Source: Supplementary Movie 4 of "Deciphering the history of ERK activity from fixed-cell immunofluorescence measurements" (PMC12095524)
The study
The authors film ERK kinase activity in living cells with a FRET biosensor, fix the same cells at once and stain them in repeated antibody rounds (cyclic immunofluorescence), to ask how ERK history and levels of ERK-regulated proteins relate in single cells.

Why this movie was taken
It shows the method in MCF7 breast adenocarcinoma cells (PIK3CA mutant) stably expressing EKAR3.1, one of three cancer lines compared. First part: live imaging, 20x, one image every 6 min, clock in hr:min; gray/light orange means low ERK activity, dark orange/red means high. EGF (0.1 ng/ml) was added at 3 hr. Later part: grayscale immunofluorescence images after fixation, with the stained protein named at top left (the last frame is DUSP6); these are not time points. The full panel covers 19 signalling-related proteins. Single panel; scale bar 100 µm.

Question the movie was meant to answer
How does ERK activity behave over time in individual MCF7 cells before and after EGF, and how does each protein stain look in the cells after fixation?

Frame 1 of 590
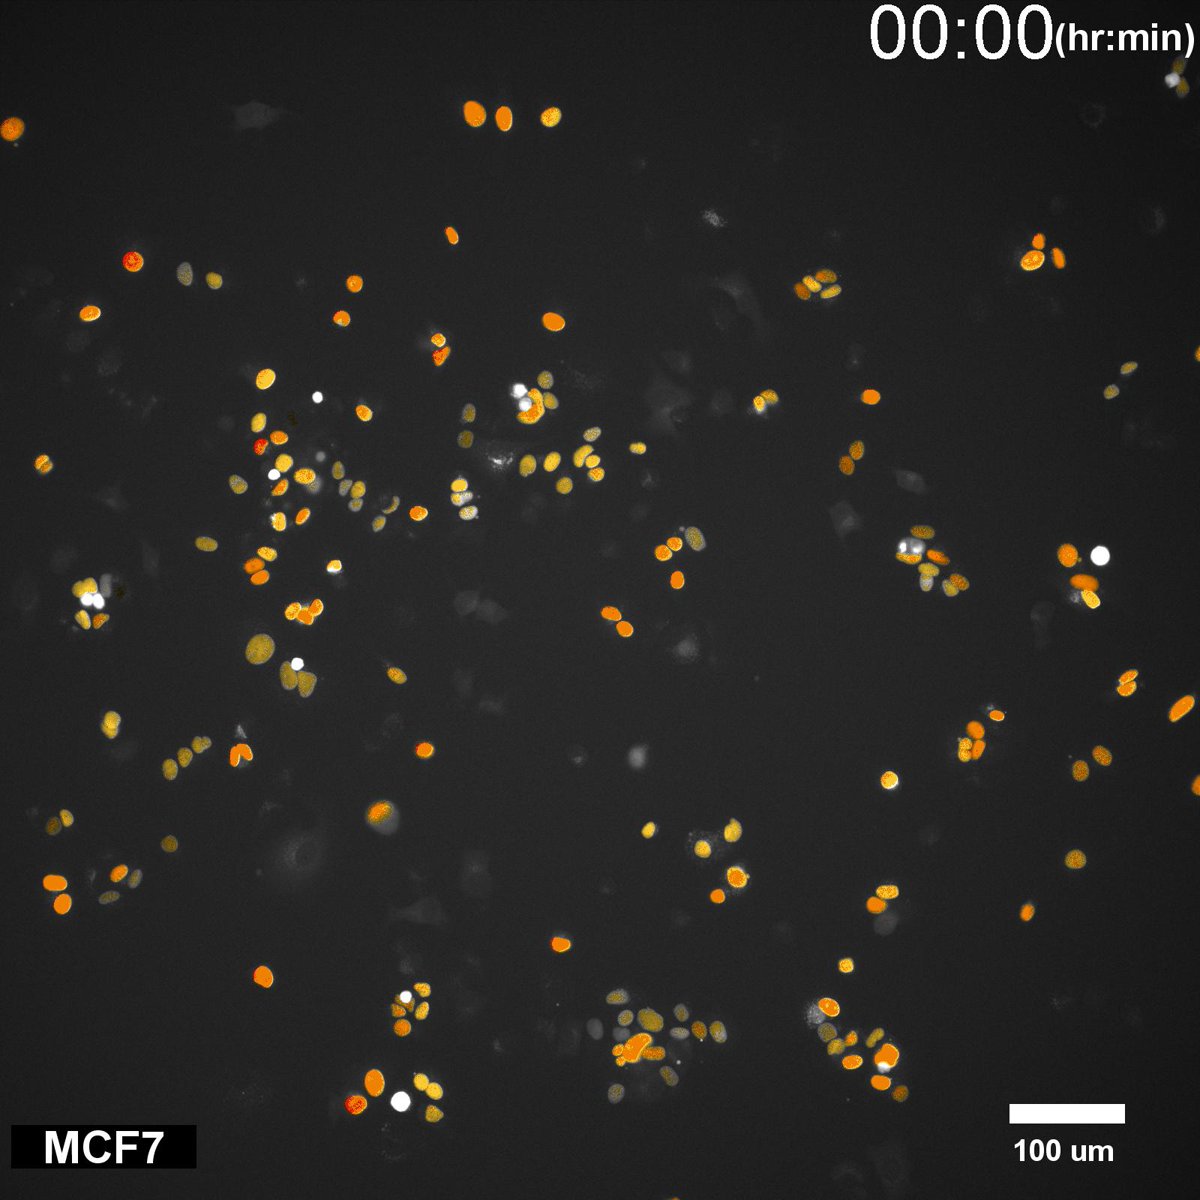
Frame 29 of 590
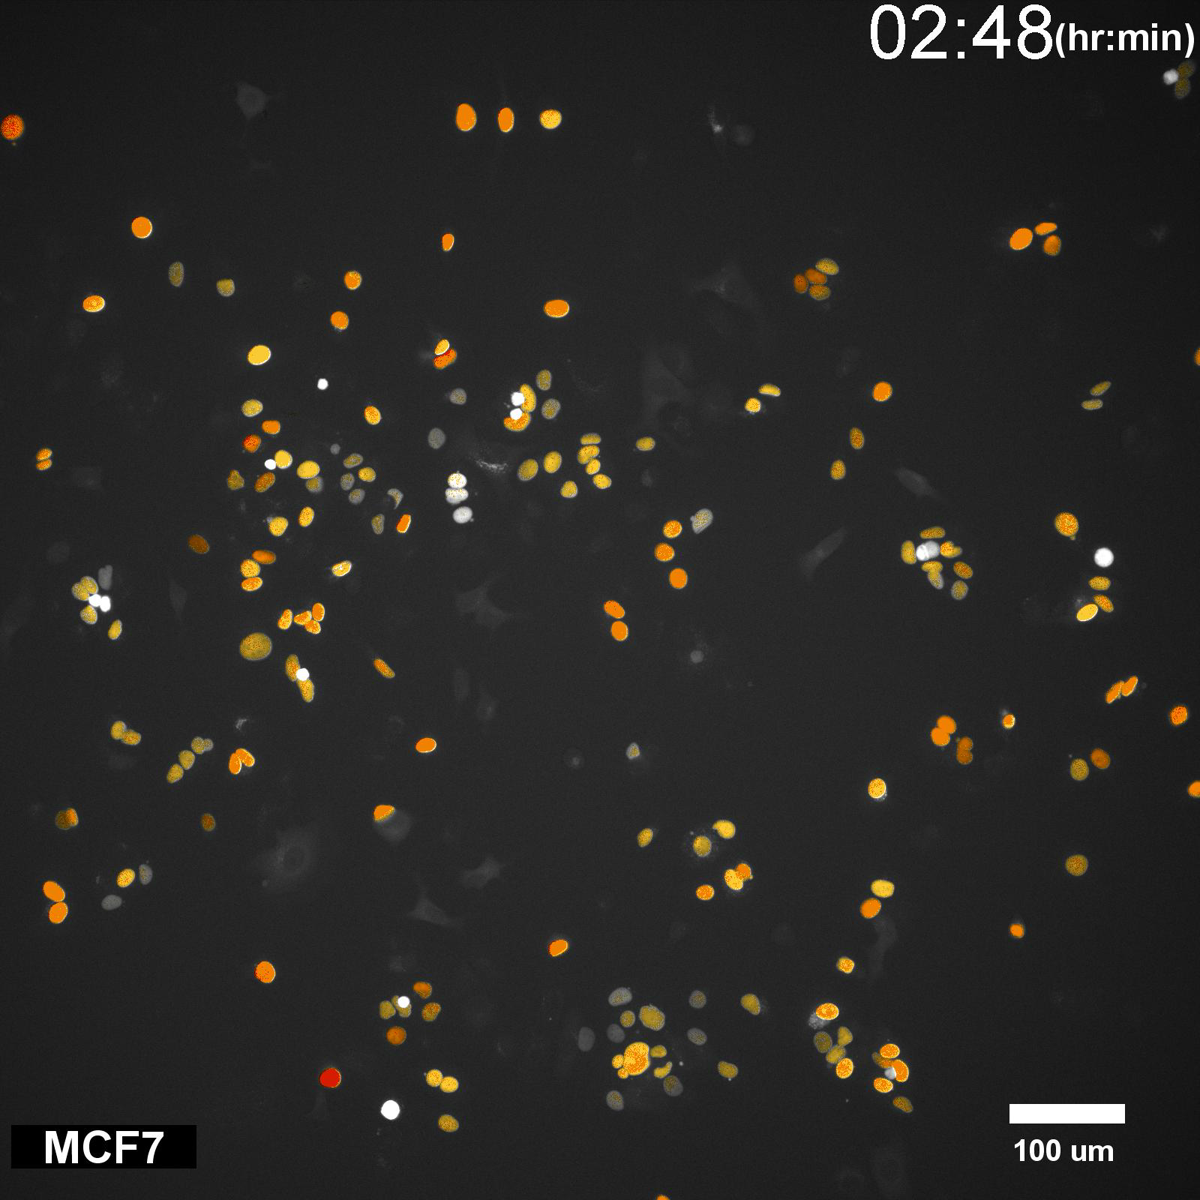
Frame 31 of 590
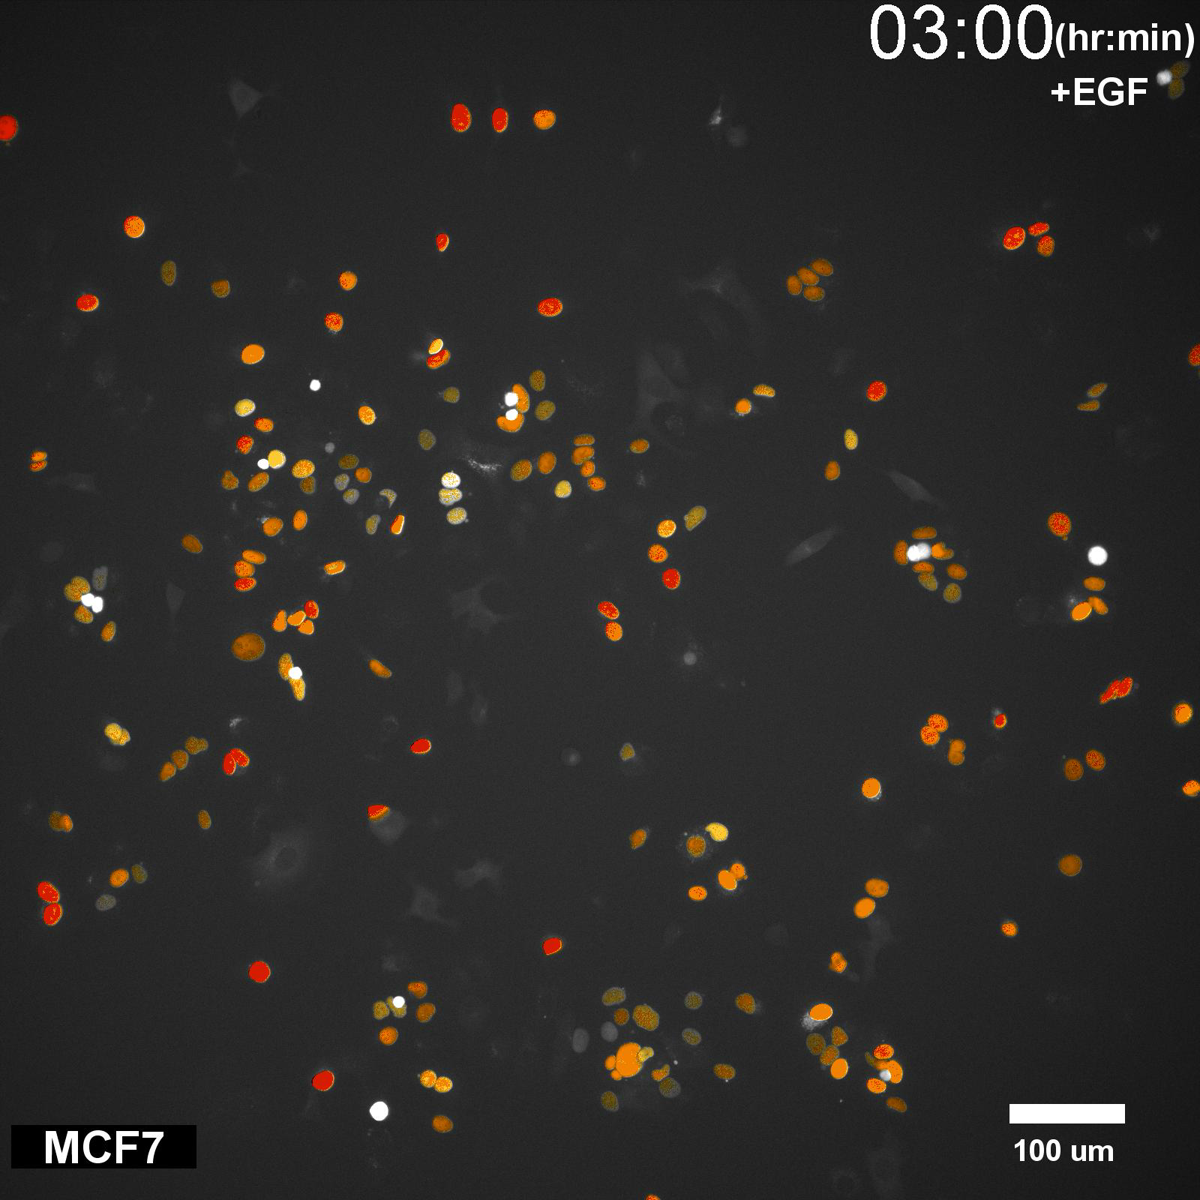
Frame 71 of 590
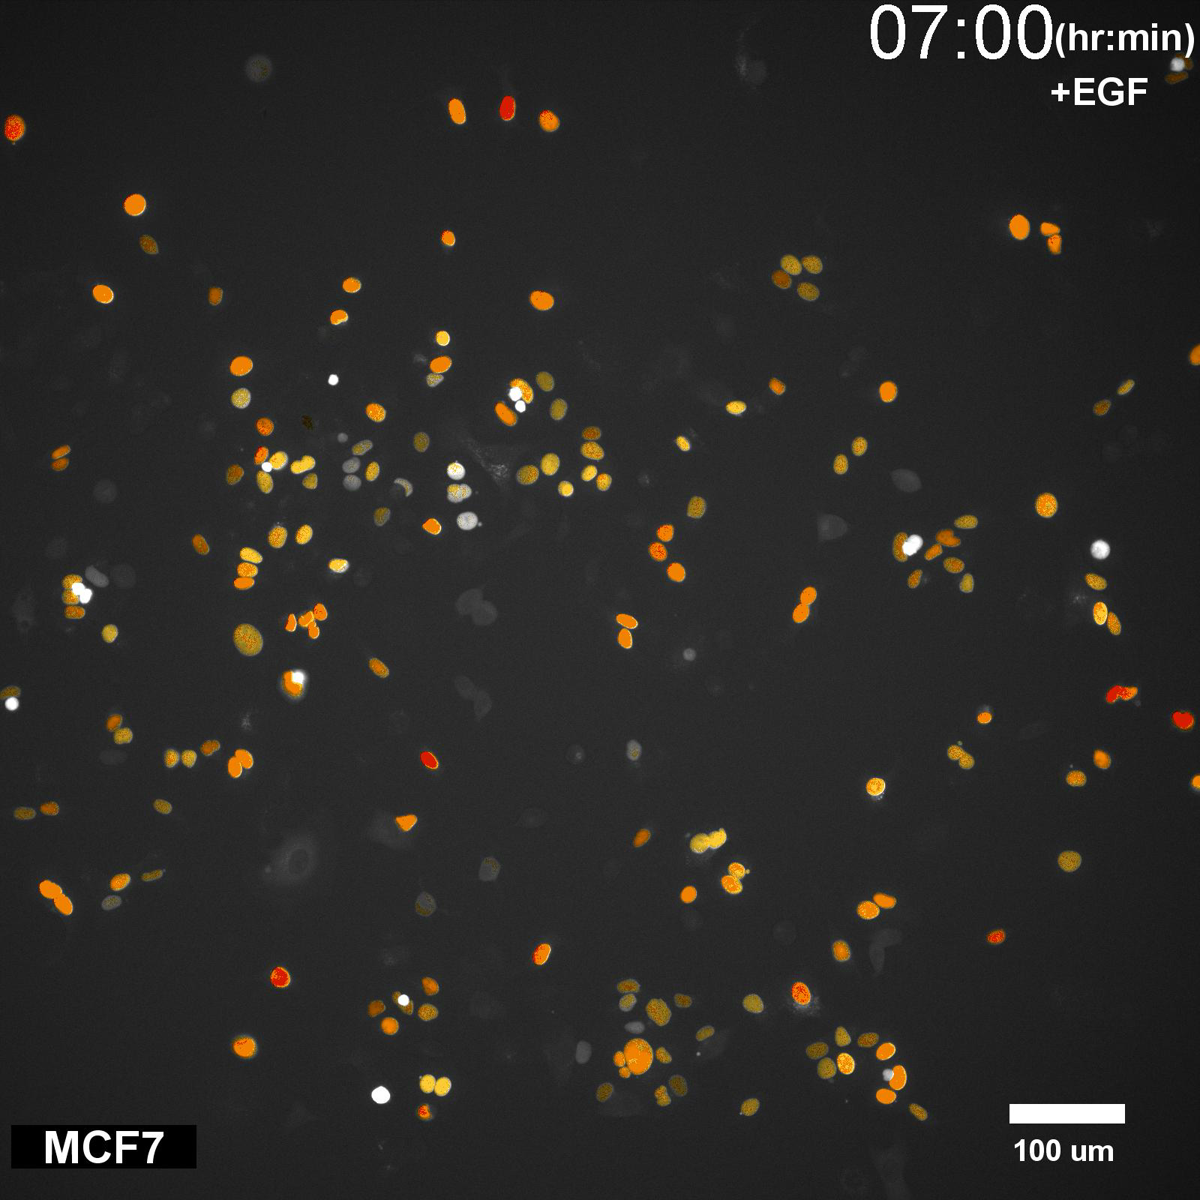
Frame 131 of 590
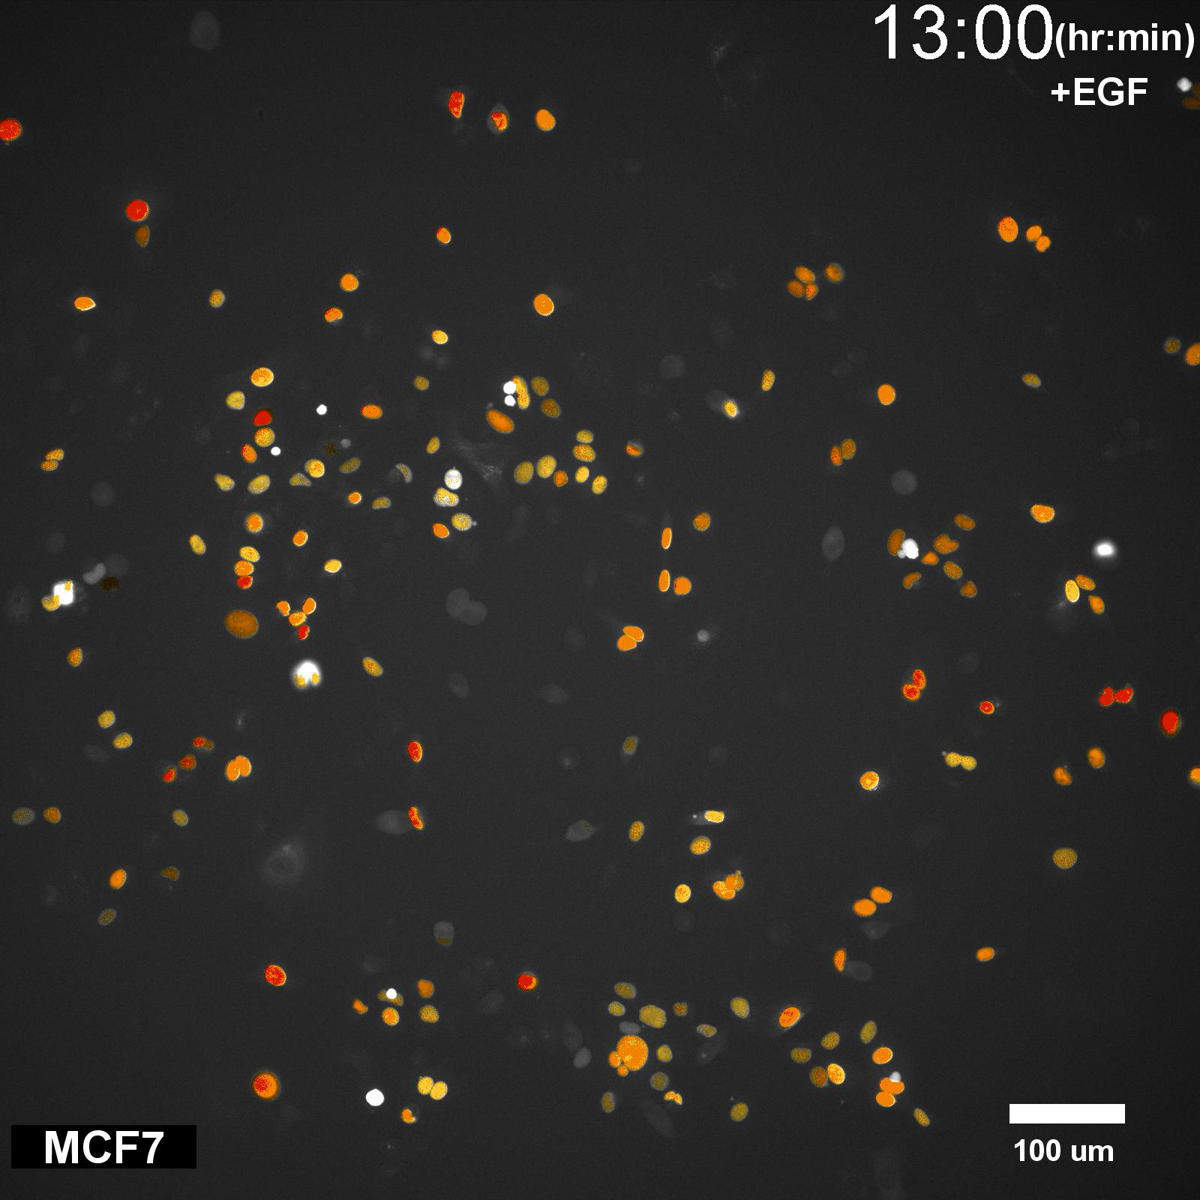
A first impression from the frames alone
Round bright bodies bordered by curved nuclei raise the possibility of cell-in-cell structures. Seen: several very bright round bodies stay next to the same nuclei for hours. Some of these nuclei look curved, or form a rim around the body. Below the large left nucleus, the bright core is ringed by ERK-reporting signal at about 14:36 to 17:54. A thin crescent nucleus is also visible in the upper crowded group at 1:36. Known: MCF7 cells are a standard model for entosis, in which an engulfed cell pushes the host nucleus into a crescent. Inference: some bodies called dying cells may be engulfed cells or corpses, not debris resting on top. ERK in the rim cell could then reflect the host.

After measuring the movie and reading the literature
Breast cancer cells may hold engulfed bodies
At one of three places examined in this film of breast cancer cells, a nucleus stays bent like a crescent around a round body for nearly 19 hours, which looks like one cell holding another or its remains, a known habit of these cells, but no enclosing membrane could be tested.

No enclosing membrane was tested at any of the three sites, so engulfment is inferred, not shown. Z-sections and a membrane or lysosome marker are needed and are not in this movie.

What is seen is clear at one of the three. In the upper crowded group a nucleus is bent for 19 hours, with a dim round disc on its concave side in 175 of 189 frames. The disc is dimmer than the nucleus, so it cannot be masking part of it. The two move together. As the disc brightens, the nucleus fills out. The shape is not constant: solidity reaches 0.92 near frame 41, and 14 frames fail the side test.

The upper-central pair is mixed. Bright bodies do mask nuclei there (visible area 402 to 346 px), and the lower body shifts from one nucleus to another, against residence in one fixed host. The stained frames are the same field, and these cells survived, whereas only 15 of 124 live objects kept a nucleus. Hoechst shows a bean-shaped upper nucleus and faint round objects beside both nuclei. Those objects may be DNA or bleed-through. Stains disagree about a vacuole: a dark hole in pp70s6k, bright signal in NF1 and pERK, no E-cadherin ring (by eye).

The body below the large left nucleus is undecided. Colour surrounds it by 82% at frame 181, but by only 24-33% at frames 118-136. The cell is rounded and hazy, jumped 29 px with its body in one interval, and was gone after staining.

Other lines do not settle specificity. Two viewed hits, one in HCC827 and one in MCF10A, were folded or ring-shaped nuclei; no A549 hit was viewed; and the scan's raw counts also favour notches over mirrored positions in HCC827 and MCF10A.

The nearest known result, PMC5624876, describes this geometry and duration in adherent MCF7, with enclosure proved by electron microscopy. PMC12524069 instead ties MCF7 entosis to loss of matrix. The source paper does not mention it in the text searched, and Figs 5 and 6 do not show it. Supplementary Figs S5-S8 were not available.

What would be new is only an ERK record in one candidate host. It rises after EGF but is low, in a dim nucleus where display colour is unreliable.

I conclude: an engulfed cell or corpse is likely at the crescent (about 60%), even odds at the pair, and not favoured at the left body (about 30%). Whether live entosis or corpse uptake, and any effect on ERK, is untested.

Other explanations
A. Debris or dead cells stuck on or between cells: about 20% crescent, 40% pair, 45% left body. For: saturated bodies overlap nuclei, the lower body of the pair moves between nuclei, and the left cell jumps 29 px in 6 min and is gone after staining. Against: the crescent's notch is not masking. B. Rim is out-of-focus light of a rounded mitotic, arrested or dying cell: fits the left rim well; it does not exclude a body inside. C. The crescent's disc is the nucleus of a weakly expressing neighbour: about 15%. For: similar dim discs in the field. Against: it keeps to the notch for 19 h. D. Micronuclei, nuclear lobes or vacuole: about 5% for the crescent, more for the small Hoechst objects of the pair.

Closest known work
Nearest: PMC5624876 (passages opened): adherent MCF7 and A431, 1.5-2% of cells in entosis, crescent host nucleus, an MCF7 host with two nuclei, stages about 1, 7, 3, 3 and over 24 h, 4 of 13 inner cells escape. Same: cell line, adherent culture, geometry, duration. Differs: it proves enclosure by electron microscopy. Left as new: only that a candidate host also carries an ERK reporter. PMC12524069 (passages opened): MEK inhibitors did not alter entosis in MCF7; it says MCF7 entosis occurs in matrix-deprived conditions, which counts against this adherent setting. PMC7563411, PMC10907354 (abstracts only): crescent outer nucleus defines the figure. Searches for ERK reporters in such hosts gave no match.

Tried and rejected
First crescent script failed on a software attribute and was redone. Notches beside saturated bodies were rejected as proof because bodies mask nuclei. The automatic scan was rejected for comparing lines, because it picks up folded nuclei and neighbours. I first took the stained field to be another field; registration showed it is the same (36.6% of 41 Hoechst nuclei on live nuclei at zero shift; mean over shifts 5.1%, SD 4.1%). The crescent and left cell cannot be checked in the stains, as no Hoechst nucleus remains there. 'DNA-positive' was withdrawn for the pair's bodies because bleed-through was not excluded.

